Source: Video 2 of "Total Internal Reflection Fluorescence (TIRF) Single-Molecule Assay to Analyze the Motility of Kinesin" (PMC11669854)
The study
A methods paper on filming purified fluorescent kinesin motors on glass-fixed microtubules by TIRF microscopy, and on measuring their velocity, run length and landing rate. There are no cells in the assay.

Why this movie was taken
It is an example recording of UNC-104(1-653), a C. elegans kinesin-3 lacking its cargo-binding domain, tagged at the C-terminus with sfGFP and made in Sf9 insect cells. A point mutant, E412K, is filmed the same way in another video. Microtubules are porcine tubulin labelled with biotin and a far-red dye, held on a biotin-streptavidin-coated coverslip, with ATP present. Two channels are merged: sfGFP motor (green) and microtubules (shown cyan; colours inferred from the frames). The microtubule image was taken once, at the start, so it does not report later microtubule changes. Motor images were taken at 10 frames per second at room temperature; the video plays at 5× speed. Whether every file frame is one camera frame is not stated. Scale bar 10 µm.

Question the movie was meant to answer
Do UNC-104(1-653) motors bind to microtubules, how often, and how do any bound motors behave?

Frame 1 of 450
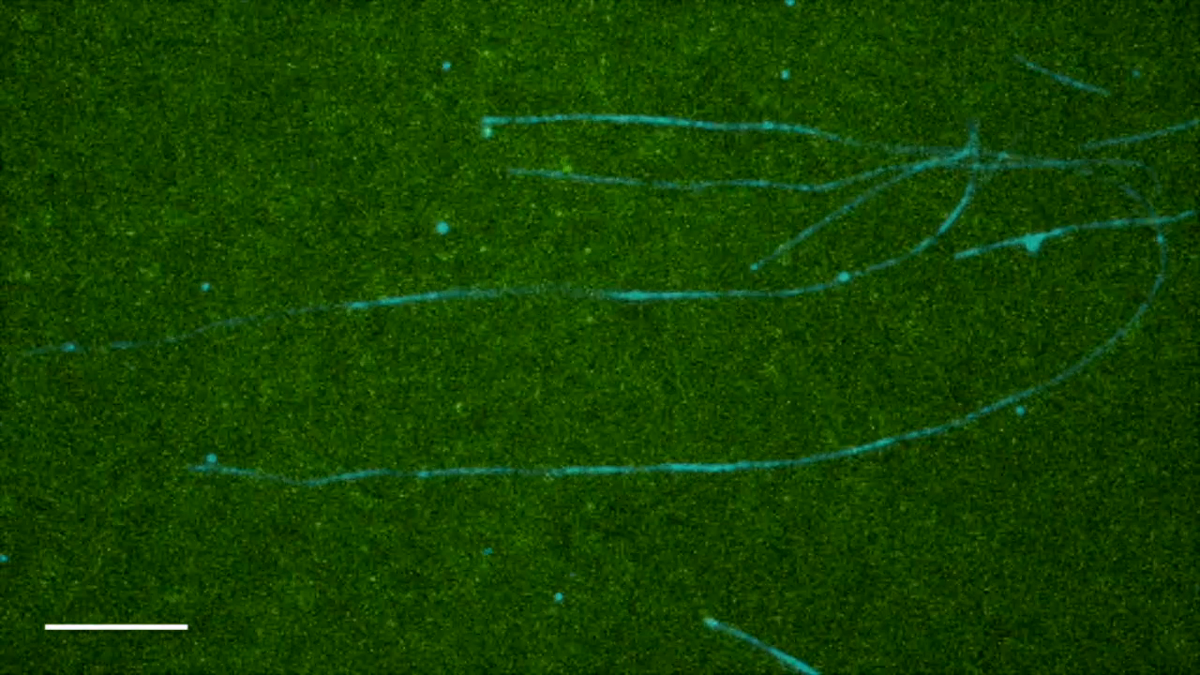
This is a stripped-down transport system: purified UNC-104(1-653) motors in solution, ATP as fuel, and microtubules tethered to glass as tracks. In worm neurons, UNC-104 carries synaptic vesicle precursors along axons. Here the cargo-binding domain is gone, so only the motor's own behaviour is tested. From other work, kinesin-3 motors need to pair to move processively: two heads alternate, each hydrolysing ATP and stepping about 8 nm toward the microtubule plus end. The retained coiled-coil and FHA regions can fold back and hold UNC-104 autoinhibited, and E412K is reported to weaken that inhibition. The movie therefore asks how often this unmutated construct lands, and whether bound motors walk, diffuse or stay put.

At the outset the tracks are nearly empty. Several long microtubules, some tens of micrometres, bend and cross, but almost no distinct sfGFP spots lie on them. One faint spot sits at the edge of a microtubule near its free end and may be a bound motor; a few others lie on bare glass, probably nonspecifically stuck protein. The speckled sfGFP background probably combines unbound motors with camera noise. A single frame cannot show movement or track polarity, and sparse occupancy could mean autoinhibition, low motor concentration or brief binding.

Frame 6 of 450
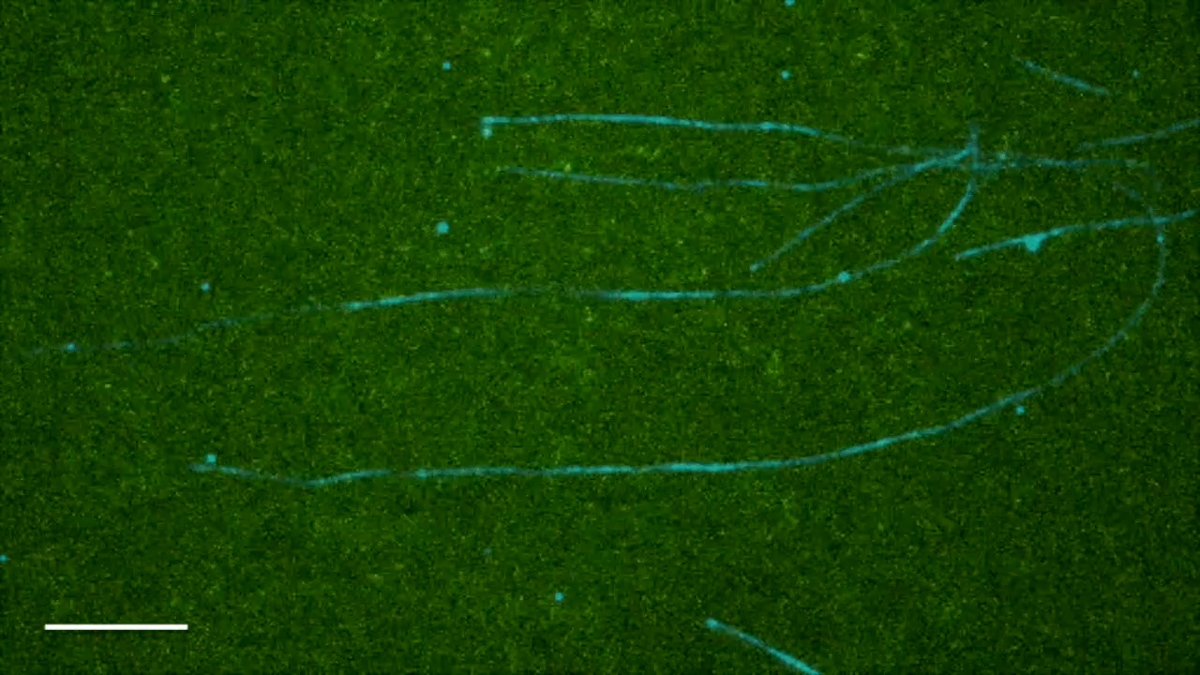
UNC-104(1-653) still leaves its tracks almost empty, and what contact it makes appears brief. An sfGFP spot lands on the long middle microtubule at frame 3, sits about 0.4 µm farther along the filament at frame 4, and is barely detectable at 5. Another appears for about one frame on the microtubule above it. The small shift could be a motor taking its first steps, a weakly held one diffusing, or two chance arrivals; so few positions cannot separate them. Similar flecks flicker over bare glass, so a passing motor or camera noise could explain the briefest spot.

The faint spot seen earlier near a microtubule's free end is still there. It lies about 0.6 µm off the filament's axis, too far for a motor on the lattice, so it is more likely protein stuck to the glass.

If file frames are camera frames, this interval covers only half a second, too little to judge landing rate or to exclude processive runs.

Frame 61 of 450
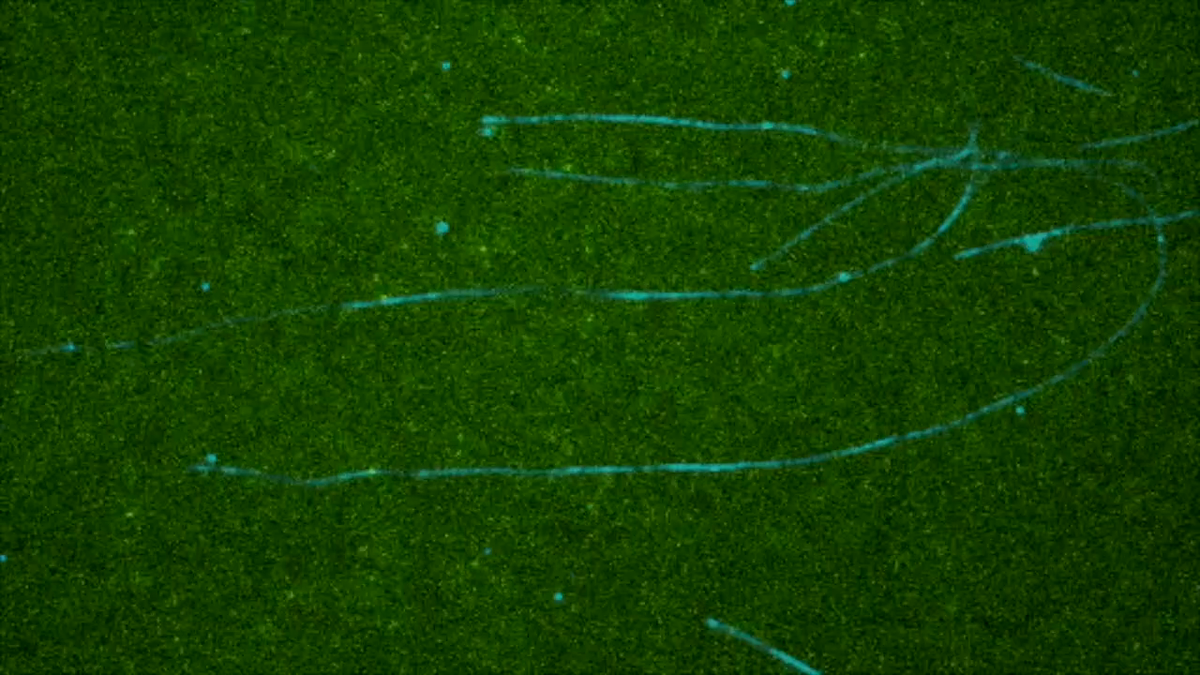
UNC-104(1-653) now walks: a motor on the upper microtubule moves steadily toward that filament's left end through frames 51-56, covering about 2.2 µm, and is gone by 57. Each file frame brings a similar advance, about 0.44 µm, as expected from heads stepping in alternation rather than diffusing. Kinesin-3 walks toward the plus end, so that end is probably plus. If file frames are camera frames the speed is over 4 µm/s. KIF1A(1-393)LZ advances about 0.35 µm per file frame in this paper's own movie, yet walks at 1.4 µm/s elsewhere [PMC9871336], so file frames probably span more than 0.1 s and the pace is ordinary for kinesin-3.

On the lower microtubule, a motor shifts rightward by 1.2 µm at 38-41 and another by 0.7 µm at 52-54, also probably short runs. A different spot flickers at one site near its mid-length from about 27 to 43, so some contacts hold without walking. The middle microtubule carries a faint spot on its left part from the start, and a brief visitor on its dim stretch at 50-52. Occupancy stays sparse, as expected of a mostly autoinhibited, monomeric population.

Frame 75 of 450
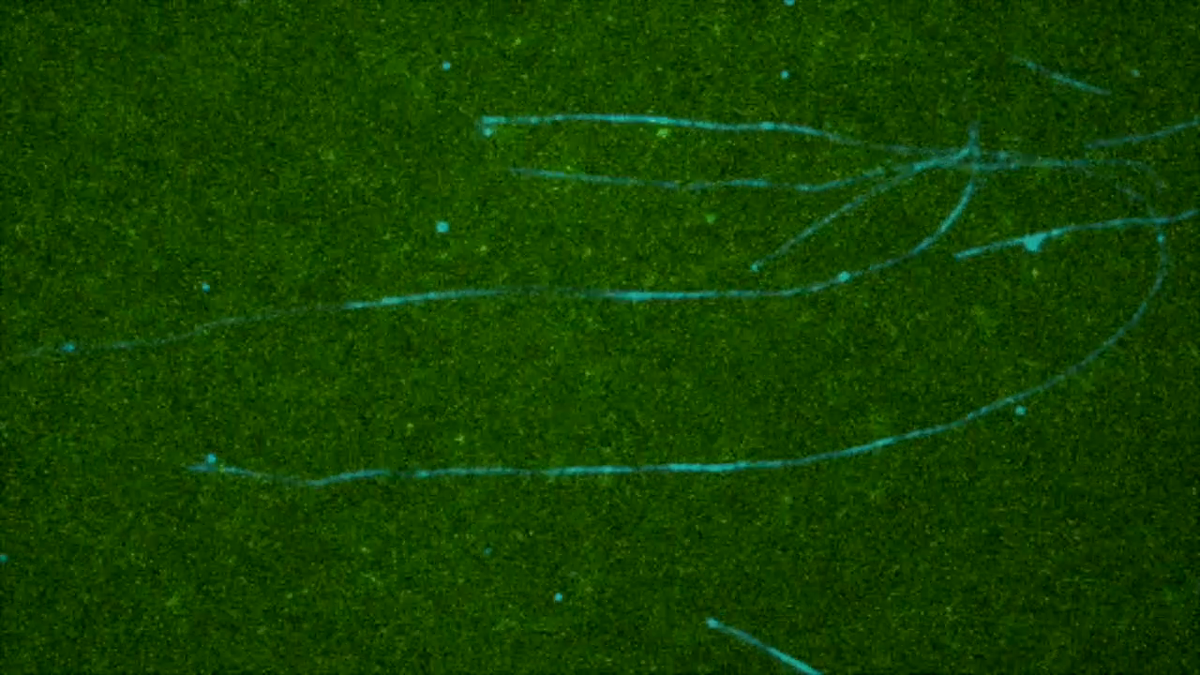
UNC-104(1-653) shows mainly holding contacts in this interval. The faint sfGFP spot on the middle microtubule's left part stays at one point: it dims in single frames but is present throughout, as it has been since the recording began. At the pace of the earlier run, about 0.4 µm per file frame, a walking motor would have travelled several micrometres by now. This molecule therefore grips the lattice without stepping, as an autoinhibited monomer, a damaged motor or protein stuck beside the track might.

Elsewhere, single-frame spots touch the second microtubule and the lower one, and a brighter one ends the interval beside the upper microtubule, slightly off its axis, so its binding is uncertain. Spots on bare glass also persist, probably stuck protein. Because such spots keep shining for many frames, bleaching is slow compared with the briefest lattice contacts, and release is the likelier reason those end. No directed run is visible between these frames.

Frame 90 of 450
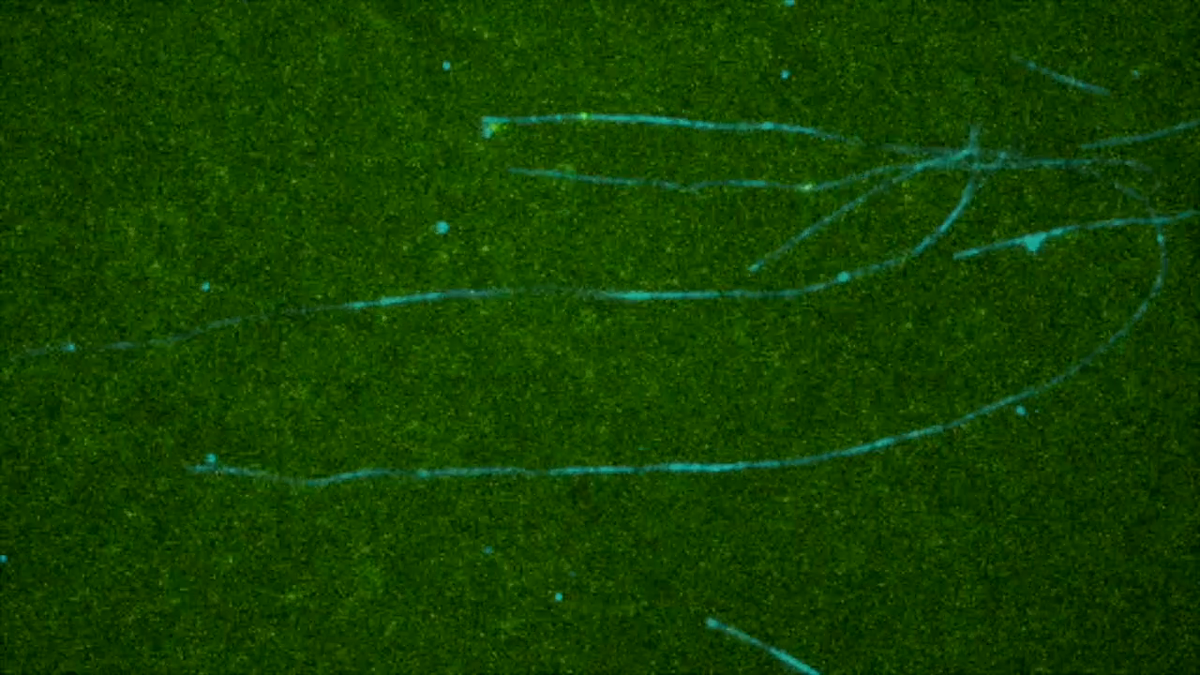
UNC-104(1-653) now gives a clear stationary contact and, on another track, a short run. A motor lands on the left part of the upper microtubule at frame 81, and its sfGFP spot stays put through 90. At the pace of the earlier run a walking motor would have covered nearly 4 µm in those ten frames, so the heads hold the lattice without productive stepping, as an autoinhibited or unpaired motor might. An inactive molecule would look similar. By contrast, a fainter motor near the left tip of the short right-hand microtubule moves about 1.4 µm along it between 83 and 87, at roughly the earlier walking pace, then is lost. It is probably a short run.

A second signal builds up near the upper microtubule's left end, beside a tubulin-bright clump. No run leads into it, so it may be end binding or nonspecific sticking. The lower microtubule receives visits at 77-78 and 85-88. The second microtubule carries a motor from 88, still there at 90. The off-axis spot beside the upper microtubule did not persist.

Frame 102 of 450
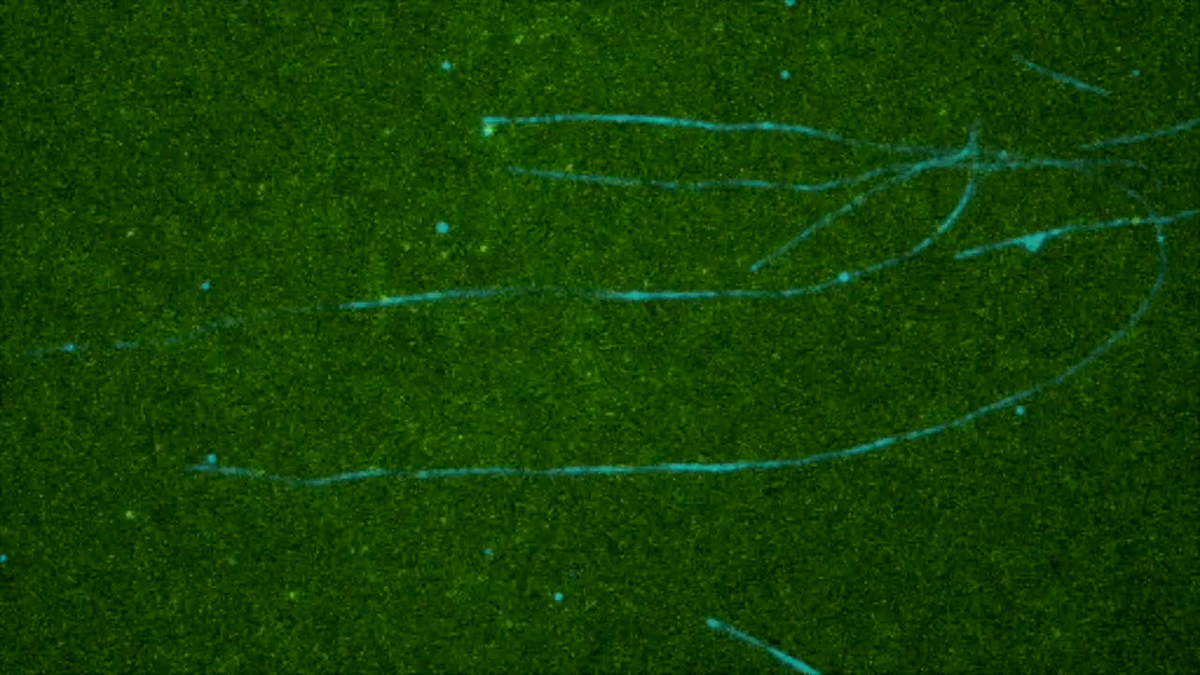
UNC-104(1-653) keeps landing and holding, and adds another short shift along a track. The motor that landed on the upper microtubule at frame 81 stays in place through 94, fourteen frames, then is lost between one frame and the next. At the walking pace seen earlier it could have covered over 5 µm. Its loss fits release or bleaching. Another motor sits at one point on the middle microtubule's dim left stretch at 91-94, then vanishes, so stationary binding recurs on separate tracks. This strengthens the case for heads that engage without productive stepping, probably autoinhibited or unpaired.

At the same time a motor on the right, rising part of the middle microtubule advances about 0.7 µm over frames 91-93. Its pace matches earlier runs, but three positions cannot exclude diffusion.

On the second microtubule the frame-88 visitor is lost by 91, and signal nearby at 94 may be a new landing. Signal at the upper microtubule's left-end clump persists and looks brighter by 100, while staying on the clump, which favours trapping or sticking.

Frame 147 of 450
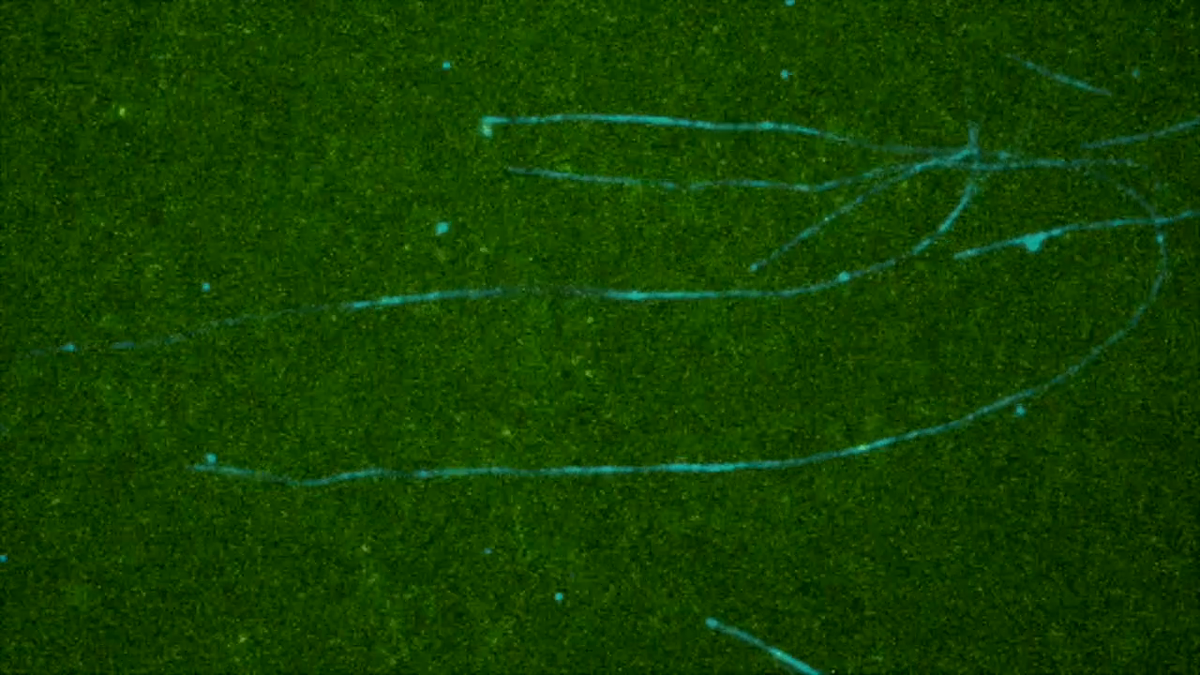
UNC-104(1-653) now walks repeatedly along one track. On the lower microtubule a motor advances rightward about 1.8 µm at frames 113-117, another about 1.4 µm at 124-130, and a third first waits at one site for about three frames, then moves off about 2 µm the same way by 139. The shared direction identifies a polarised, ATP-driven walk rather than diffusion, and suggests this filament's plus end lies that way. The third motor pauses before walking, as might happen if two heads must first pair or release their inhibition, though a late-arriving partner cannot be seen here.

Stationary contacts continue. On the second microtubule a bright spot holds from 135 to 146, with one small step of about 0.4 µm, and one on the short branch holds at 127-133. The motor on the lower microtubule's right half has held since 139. The faint spot on the middle microtubule's left part remains, as does the one just off the second microtubule, whose distance from the axis marks it as glass-stuck. Holding and walking motors thus share the same tracks.

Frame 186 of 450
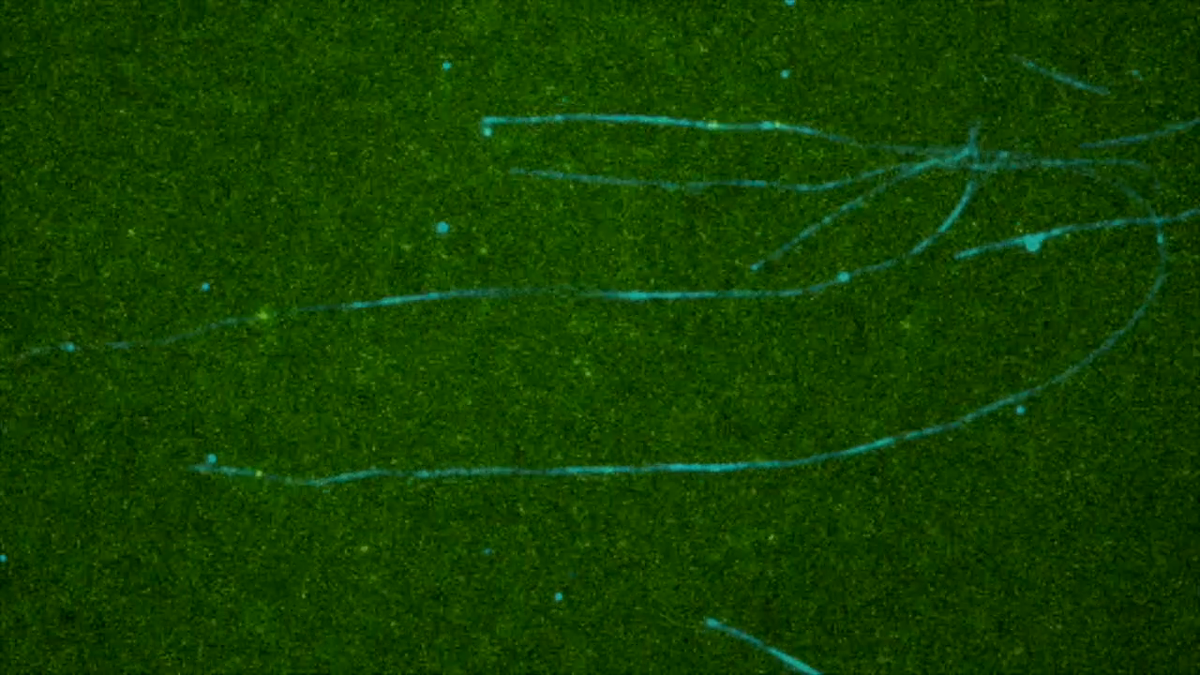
UNC-104(1-653) both walks and holds here. Near the left end of the lower microtubule several brief motors move rightward between frames 162 and 171, the clearest covering about 1 µm at 169-171; their overlap leaves the exact number uncertain. They share the direction of the earlier runs on this filament. On the second microtubule a motor shifts about 0.5 µm at 176-178.

Two motors instead stay put. One lands on the right part of the upper microtubule at 173, shifts once by about 0.4 µm at 178, and is still there at 186. The other has held near the lower microtubule's left end since about 173. At walking pace each would have gone about 5 µm, so their heads grip without productive stepping, as autoinhibited or unpaired motors might.

The visitor to the lower microtubule's right half stays at its site until 156, then is lost. The faint spot on the middle microtubule's left part also goes at about 156, in one step after more than 150 frames, as bleaching or release of one molecule would look. At 186 new spots appear on the upper microtubule and on the middle one's dim stretch. Spots on bare glass still limit how much immobility alone can reveal.

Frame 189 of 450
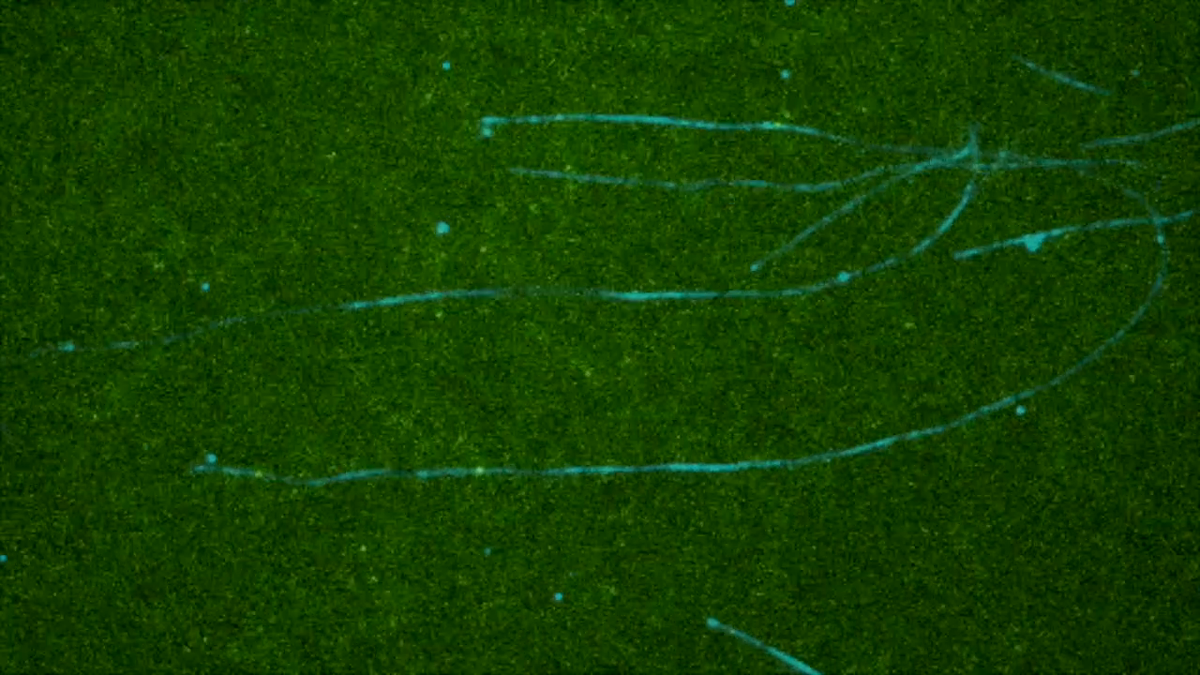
UNC-104(1-653) makes another short run. The bright motor signal on the middle microtubule's dim left stretch moves along the filament, toward its brighter section, by about 0.45 µm in each of frames 187 and 188, before vanishing at 189. Its 0.9 µm path is short, and three positions alone could be diffusion, but the equal advances match the pace of the longer runs already seen. A walking dimer that soon falls off is therefore the likelier reading. Its brightness could mean several motors travelling together or one unusually well-lit molecule.

Elsewhere, stationary binding continues. The motor on the upper microtubule's right part and the one near the lower microtubule's left end keep their positions. The upper microtubule's other visitor, which shifted slightly toward the left end at 185-186, is gone by 187. A new spot on the lower microtubule holds at 188 and 189, too briefly to judge. So within a few frames walking and non-walking motors coexist on different tracks, which suggests a mixed population rather than a failure of ATP supply.

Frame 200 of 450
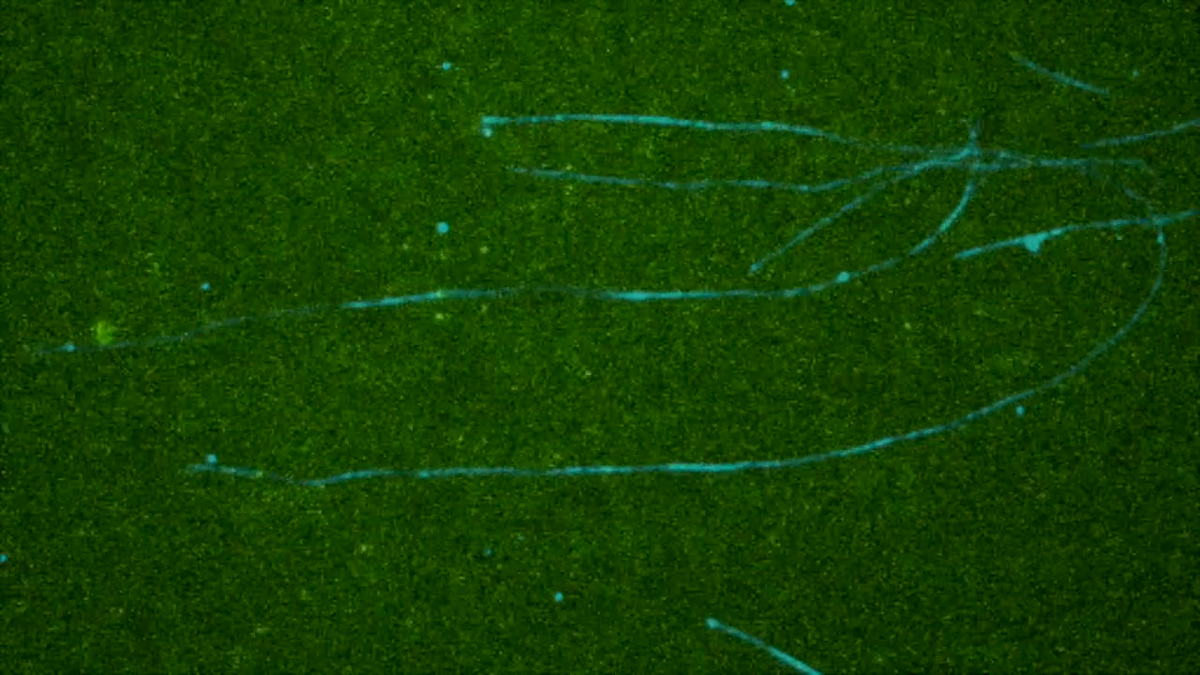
UNC-104(1-653) continues to grip without sustained walking, and some contacts now end. The motor near the lower microtubule's left end is still at the same point at frame 200, faint but distinct; at walking pace it could have covered over 10 µm since 173. The newer visitor farther along that microtubule does not hold still: it jumps about 0.9 µm forward by 191, stays there to 194, slips back about 0.6 µm at 195 and is gone by 196. If this is one molecule, moving both ways points to a weakly held motor diffusing on the lattice, as UNC-104 monomers do in other work [PMC10945585], rather than to a run. The motor on the upper microtubule's right part dims after 192 and is only intermittently detectable by 200. Release or bleaching could explain these losses.

A new spot has settled on the middle microtubule's brighter left section since about 197 and is clear at 200. A much broader sfGFP patch appears beside its far-left end, mostly off the lattice. It was absent a frame earlier, so it is probably an aggregate arriving from solution, not a single motor landing.

